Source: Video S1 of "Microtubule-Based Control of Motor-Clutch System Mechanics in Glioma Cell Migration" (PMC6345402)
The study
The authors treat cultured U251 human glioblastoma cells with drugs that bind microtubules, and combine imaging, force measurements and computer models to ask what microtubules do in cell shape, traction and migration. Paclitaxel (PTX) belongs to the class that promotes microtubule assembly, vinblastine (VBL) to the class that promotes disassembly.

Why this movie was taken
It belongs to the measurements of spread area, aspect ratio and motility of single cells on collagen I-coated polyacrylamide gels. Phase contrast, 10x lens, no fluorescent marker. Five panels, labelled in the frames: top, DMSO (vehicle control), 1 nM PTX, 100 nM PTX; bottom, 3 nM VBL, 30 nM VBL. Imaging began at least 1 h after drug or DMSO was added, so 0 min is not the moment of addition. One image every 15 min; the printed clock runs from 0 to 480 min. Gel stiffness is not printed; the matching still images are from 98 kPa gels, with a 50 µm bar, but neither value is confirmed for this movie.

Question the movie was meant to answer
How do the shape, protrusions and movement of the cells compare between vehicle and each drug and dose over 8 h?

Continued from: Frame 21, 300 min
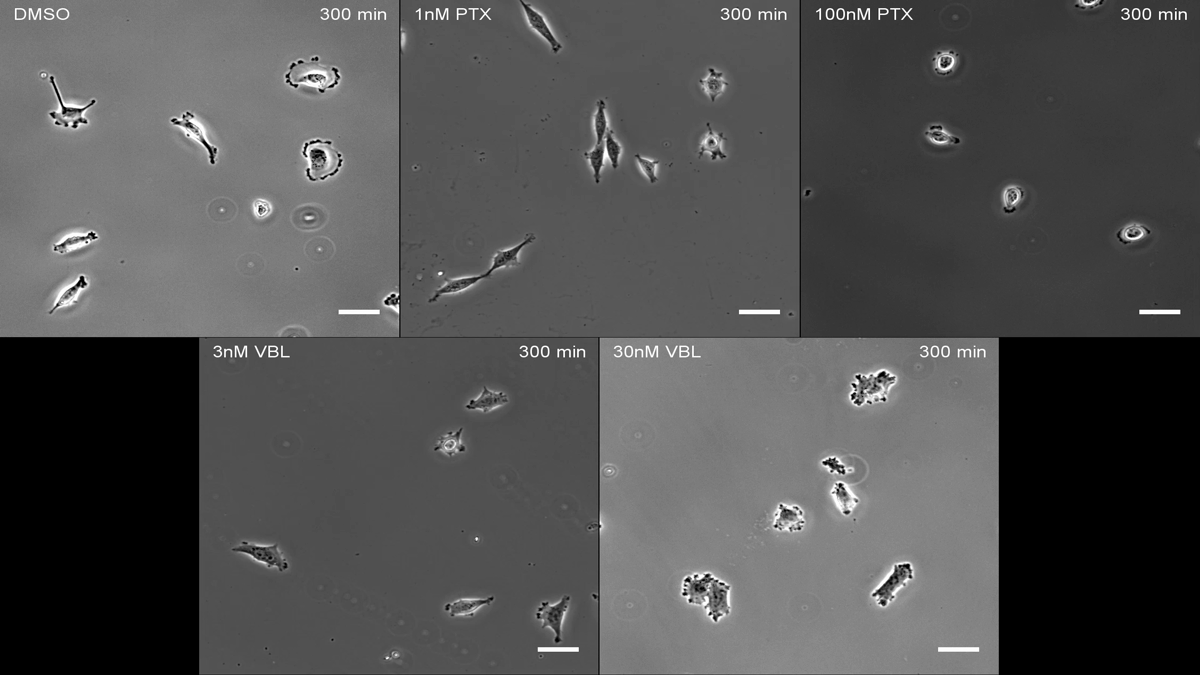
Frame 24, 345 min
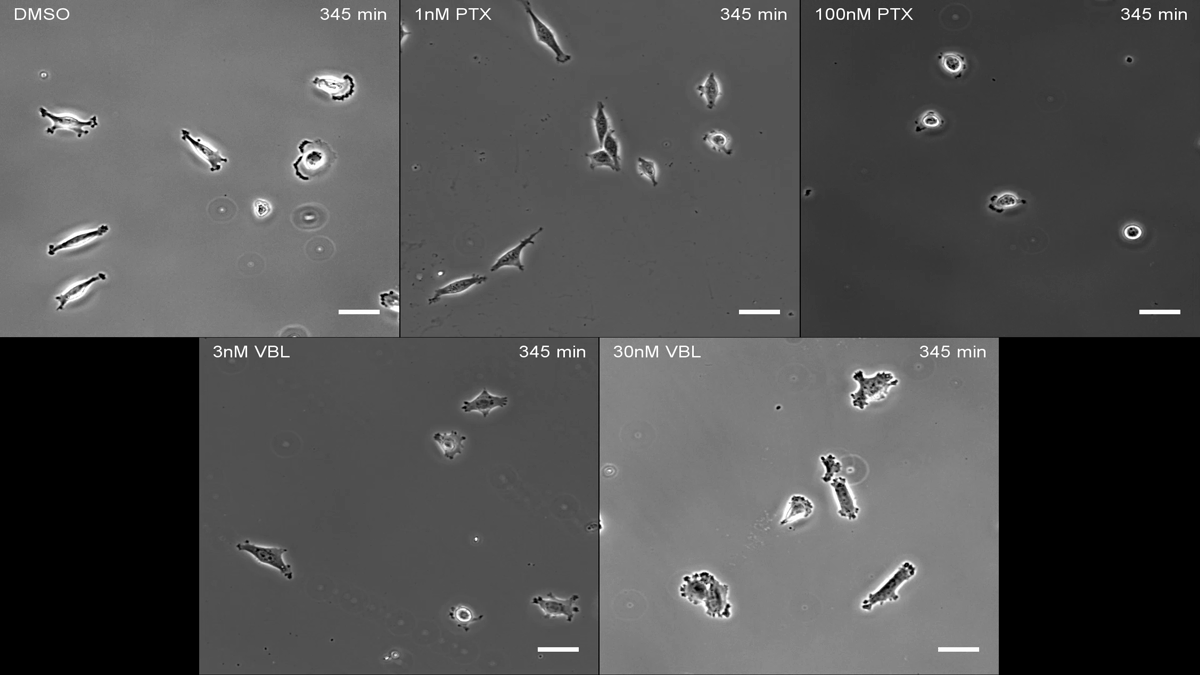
The vehicle cells resolve competing fronts by letting one end fail. The upper parted neighbour split its wide rim into two opposed fans and stretched between them until 330 min, then lost one fan by 345 min and recoiled into the other, probably because myosin tension broke the weaker adhesions. The upper-left cell's tail held through 330 min while its broad fan broke into several arms; after the tail released, it took a new axis across the old one. One daughter elongated, while the other contracted and rebuilt a spindle within 15 min.

At 30 nM VBL the cell body left by the neck failure formed a fan with a tapered rear and shifted forward, so this dose permits front-rear polarity and that body has recovered from its recoil. The abandoned piece still reshapes its projections 90 min after separation, while its parent body lies well away, consistent with locally self-sustaining actin; a different cell, the elongated neighbour, has extended until its end abuts the piece.

At 3 nM VBL one spindle collapsed to a sphere as its ringed neighbour elongated. At 100 nM PTX cells shift modestly and one rounds. The 1 nM PTX pair has parted, leaving a clear gap between the tips.

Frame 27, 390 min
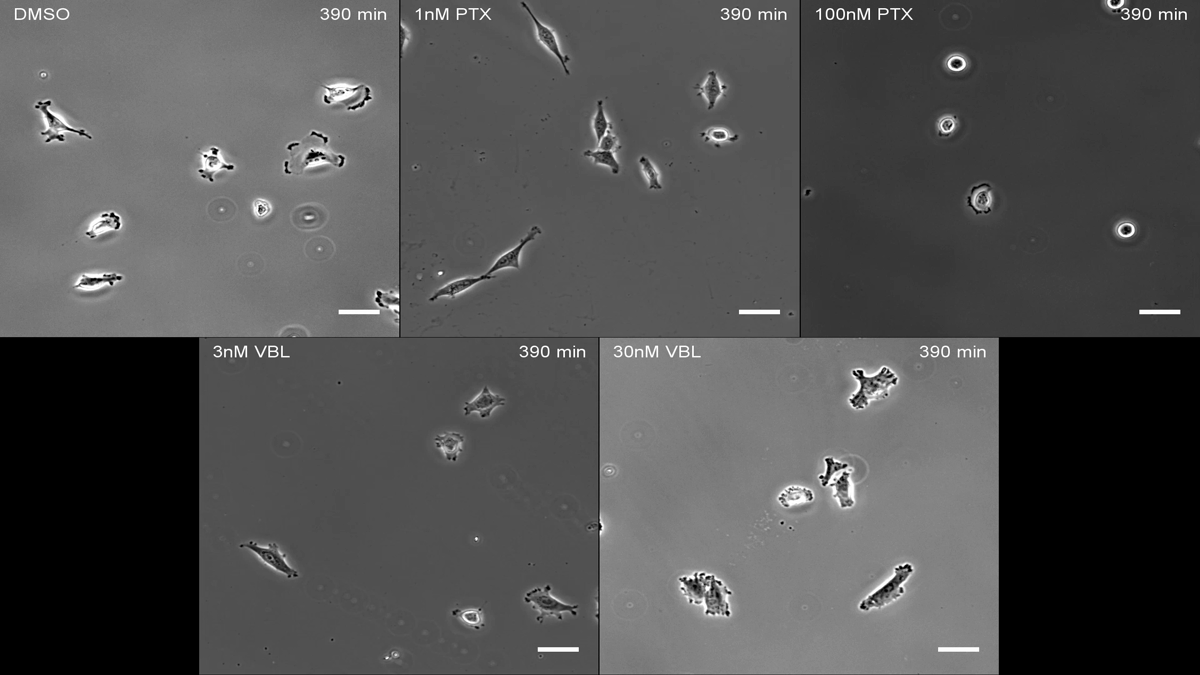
The vehicle cells keep converting tension into displacement. The upper parted neighbour rebuilt two opposed fans, stretched between them until 375 min, then lost the same side again by 390 min and recoiled toward the same surviving fan. A repeat after 45 min suggests slow loading and abrupt adhesion failure, with a directional bias that outlasts one cycle. The middle spindle lengthened, then collapsed within one interval and put out several arms; the upper daughter dropped its tail and shifted toward its active end.

At 30 nM VBL the fan-shaped parent body was rounder and ringed at 360 min, but by 375 min it had rebuilt a broad edge on much the same side and by 390 min was a half-moon behind it, so its polarity lapsed and returned. The neighbour beside the abandoned piece stretched away, then its far end released and it recoiled toward the piece. The two outlines separated at 360 min and still show a bright boundary at 390 min, so they look like touching neighbours rather than one cell.

At 100 nM PTX three cells are now rounded; two stayed spherical for at least 30 min, from weak adhesion or possibly mitotic arrest. The 3 nM VBL sphere re-extends undivided. The 1 nM PTX pair, apart at 345 min, is touching again.

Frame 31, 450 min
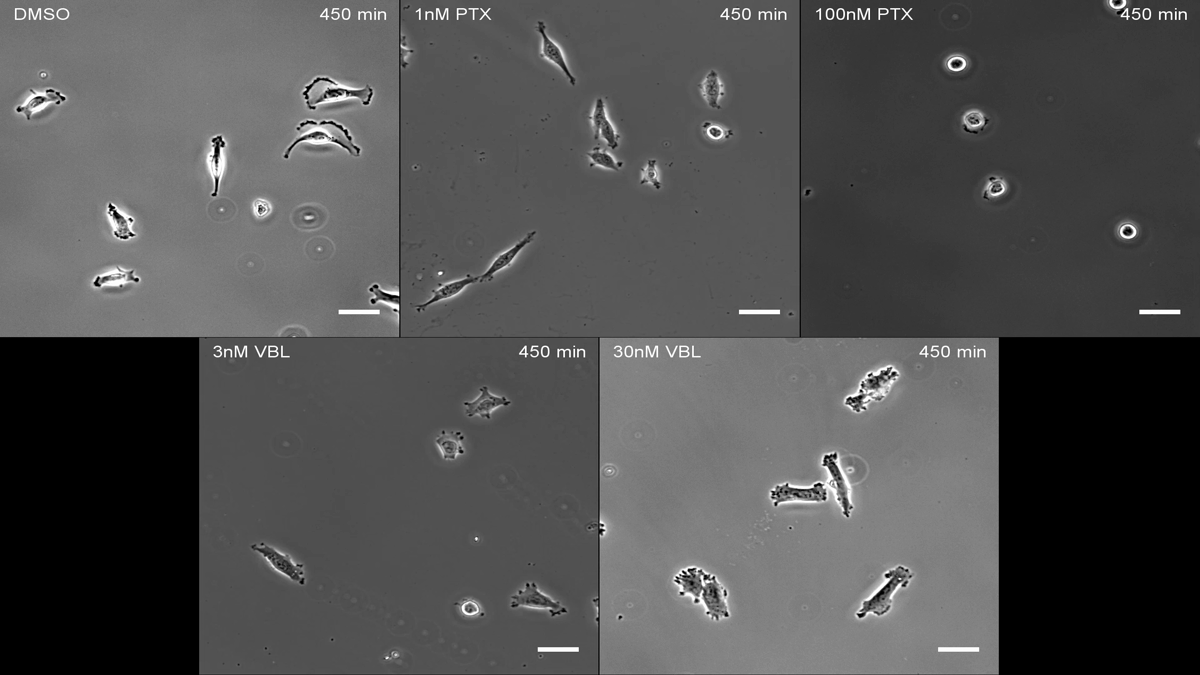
The vehicle cells pick one front from several competing protrusions, then use it. The upper-left cell stretched three arms to 420 min, resolved into a fan with one tail by 435 min, then released the tail and recoiled forward. The middle cell narrowed several arms to a spindle. The lower parted neighbour advanced behind one broad crescent, its body bowed between two anchored ends. The upper one rebuilt the side it had lost twice, and that side is now its wider front, so the directional bias I proposed was not durable.

At 100 nM PTX two spheres have stayed undivided for 90 to 105 min, far longer than the vehicle cell stayed round before cytokinesis. This strengthens mitotic arrest, though poor adhesion remains possible without a chromatin marker. They have also stopped shifting, while a neighbour that still makes small edges moved about two thirds of a scale-bar length, so displacement there goes with edge activity.

At 30 nM VBL the abandoned piece now lies within one elongated outline with the neighbour it had been touching, from overlap, tight adhesion or possibly fusion. The parent body has elongated separately, and its end now reaches that outline from the side. Low-dose cells differ: most 1 nM PTX cells stay put, while the lower right-hand 3 nM VBL cell drifts on.

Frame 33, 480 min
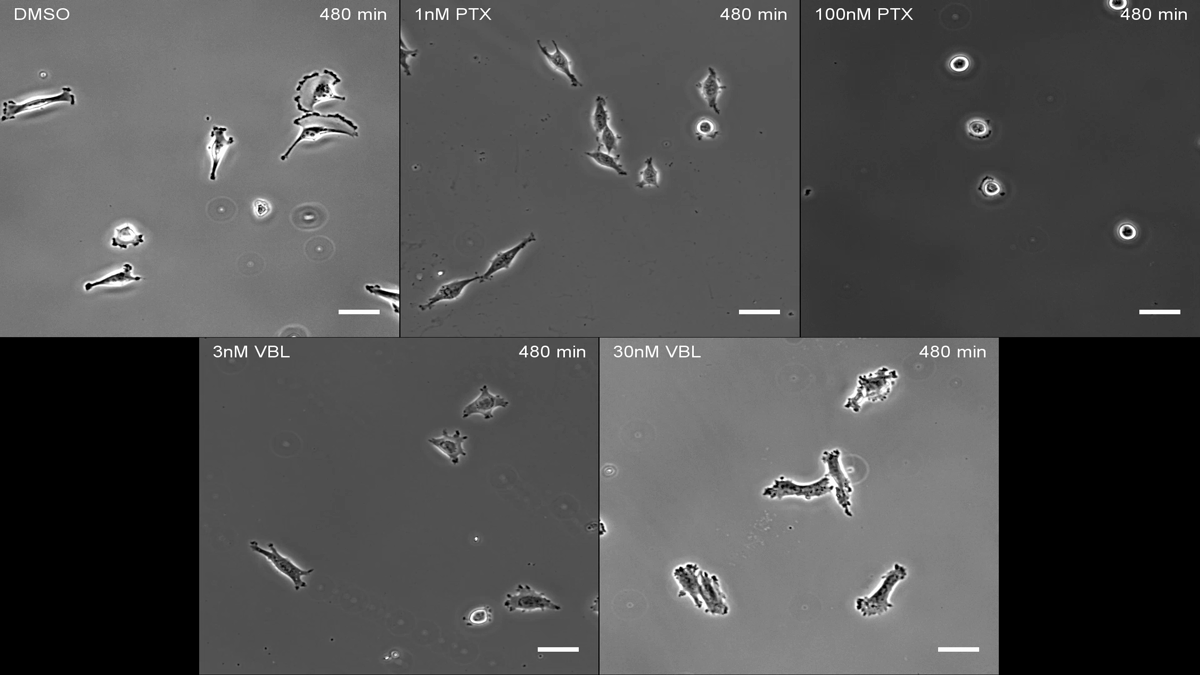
The vehicle cells keep breaking symmetry, and release under tension still chooses the direction. The upper parted neighbour lost its smaller fan by 465 min and recoiled into the wider one, the side that had failed twice before, so its bias has reversed. The lower neighbour drew in one anchored end and stretched the other into a tail; its front now meets the upper cell's rim without obvious collapse. The middle spindle shortened, then rebuilt a broad end and tail, while the upper daughter rounded within a ring of projections.

At 100 nM PTX the two spheres remain undivided, and the others make only small edges. At 30 nM VBL the lower-left neighbours now lie as parallel, elongated bodies with little travel, and the parent body presses one long arm end-on against the neighbour that took in the abandoned piece's outline. Low-dose cells still reshape: a 1 nM PTX spindle forked and a ringed 3 nM VBL cell became triangular.

Over 8 h, then, all conditions retained some edge activity. High-dose PTX mainly limited spreading: its cells still shifted 0.6 to 1.3 scale-bar lengths, against 1.8 to 2.0 for three vehicle lineages followed throughout. High-dose VBL mainly uncoupled protrusion from travel: three outlines grew or elongated yet moved less than 0.3. Probably balanced microtubule dynamics coordinate front selection with rear release, but few cells and no microtubule marker leave this unproven.

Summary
U251 cells move by pushing edges outward with actin, gripping collagen, and pulling with myosin until one end lets go. The vehicle cells repeated this cycle throughout: the middle spindle stretched to 225 min and released its tail by 240 min, and another cell dropped a competing fan by 345 and again by 390 min. One vehicle cell rounded at 105 min, was dividing by 135 min, and its daughters had respread by 195 min.

At 1 nM PTX a round cell with a metaphase-like bar apparently divided between 0 and 15 min. At 100 nM PTX protrusions came and went, but cells stayed small; two became smooth spheres by 345 and 360 min and did not divide by 480 min. At 30 nM VBL ringed projections at 0 min gave way to elongated shapes, while most bodies stayed in place.

Microtubules were not seen. Their role, probably coordinating front choice with rear release, is inferred.

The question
Partly answered. The vehicle cells polarize, lose axes and relocate (0, 105, 240, 480 min): three lineages ended 1.8 to 2.0 scale-bar lengths from their start, though one parted neighbour ended near where it began. High-dose PTX gives compact cells with small, short-lived edges; they shift as much per interval as vehicle cells but end only 0.6 to 1.3 bar lengths away. High-dose VBL cells stay well spread, with many rim projections, and three isolated outlines moved less than 0.3, even when elongated; a fourth cell moved visibly after its neck broke. The high doses therefore differ from vehicle and from each other. At 1 nM PTX and 3 nM VBL, spindles, arms and ringed shapes coexist. Most measured cells there moved less than 0.4, but one 3 nM VBL cell moved 2.3, the farthest in the movie, another about 1, and an entering 1 nM PTX cell also advanced. A handful of cells per condition and no pre-drug frames prevent a firm dose ranking.

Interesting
1. At 30 nM VBL a neck thinned by 240 min and broke by 255 min, leaving an active piece. The parent body became the fan-shaped cell; the later joined outline (450 min) is the piece plus a neighbour. In other cells, GEF-H1 released from microtubules activates RhoA, and strong contraction with failed rear release fragments cells (PMC7842913), so a similar imbalance is possible here. Overlap, adhesion or fusion could explain the joining. High confidence in the identities, low in the cause; test with mixed membrane labels, a nuclear marker and GEF-H1 depletion.

2. The 1 nM PTX division contrasts with the undivided spheres at 100 nM PTX, which are about as large as the vehicle cell's mitotic sphere and stayed round for 120 to 135 min. Dose-dependent spindle failure would fit, but adhesion loss or chance could too. Moderate confidence in the division, low in arrest; test with H2B imaging.

3. At 30 nM VBL the lower-left outline shows two dark centres by 60 to 75 min, a cleft by 165 min, and two parallel bodies at 480 min, with no spherical rounding. Two cells overlapping from the start are more likely than division, but a binucleate cell splitting is possible. Moderate confidence; test with H2B and membrane imaging.

4. All four 100 nM PTX cells ended displaced in broadly the same direction while fixed debris stayed put, arguing against stage drift. Once two became spheres they stopped, while a neighbour with active edges kept moving, which argues against fluid flow. Edge-driven movement with chance alignment is likelier. Low confidence; test with more cells, beads and reversed flow.

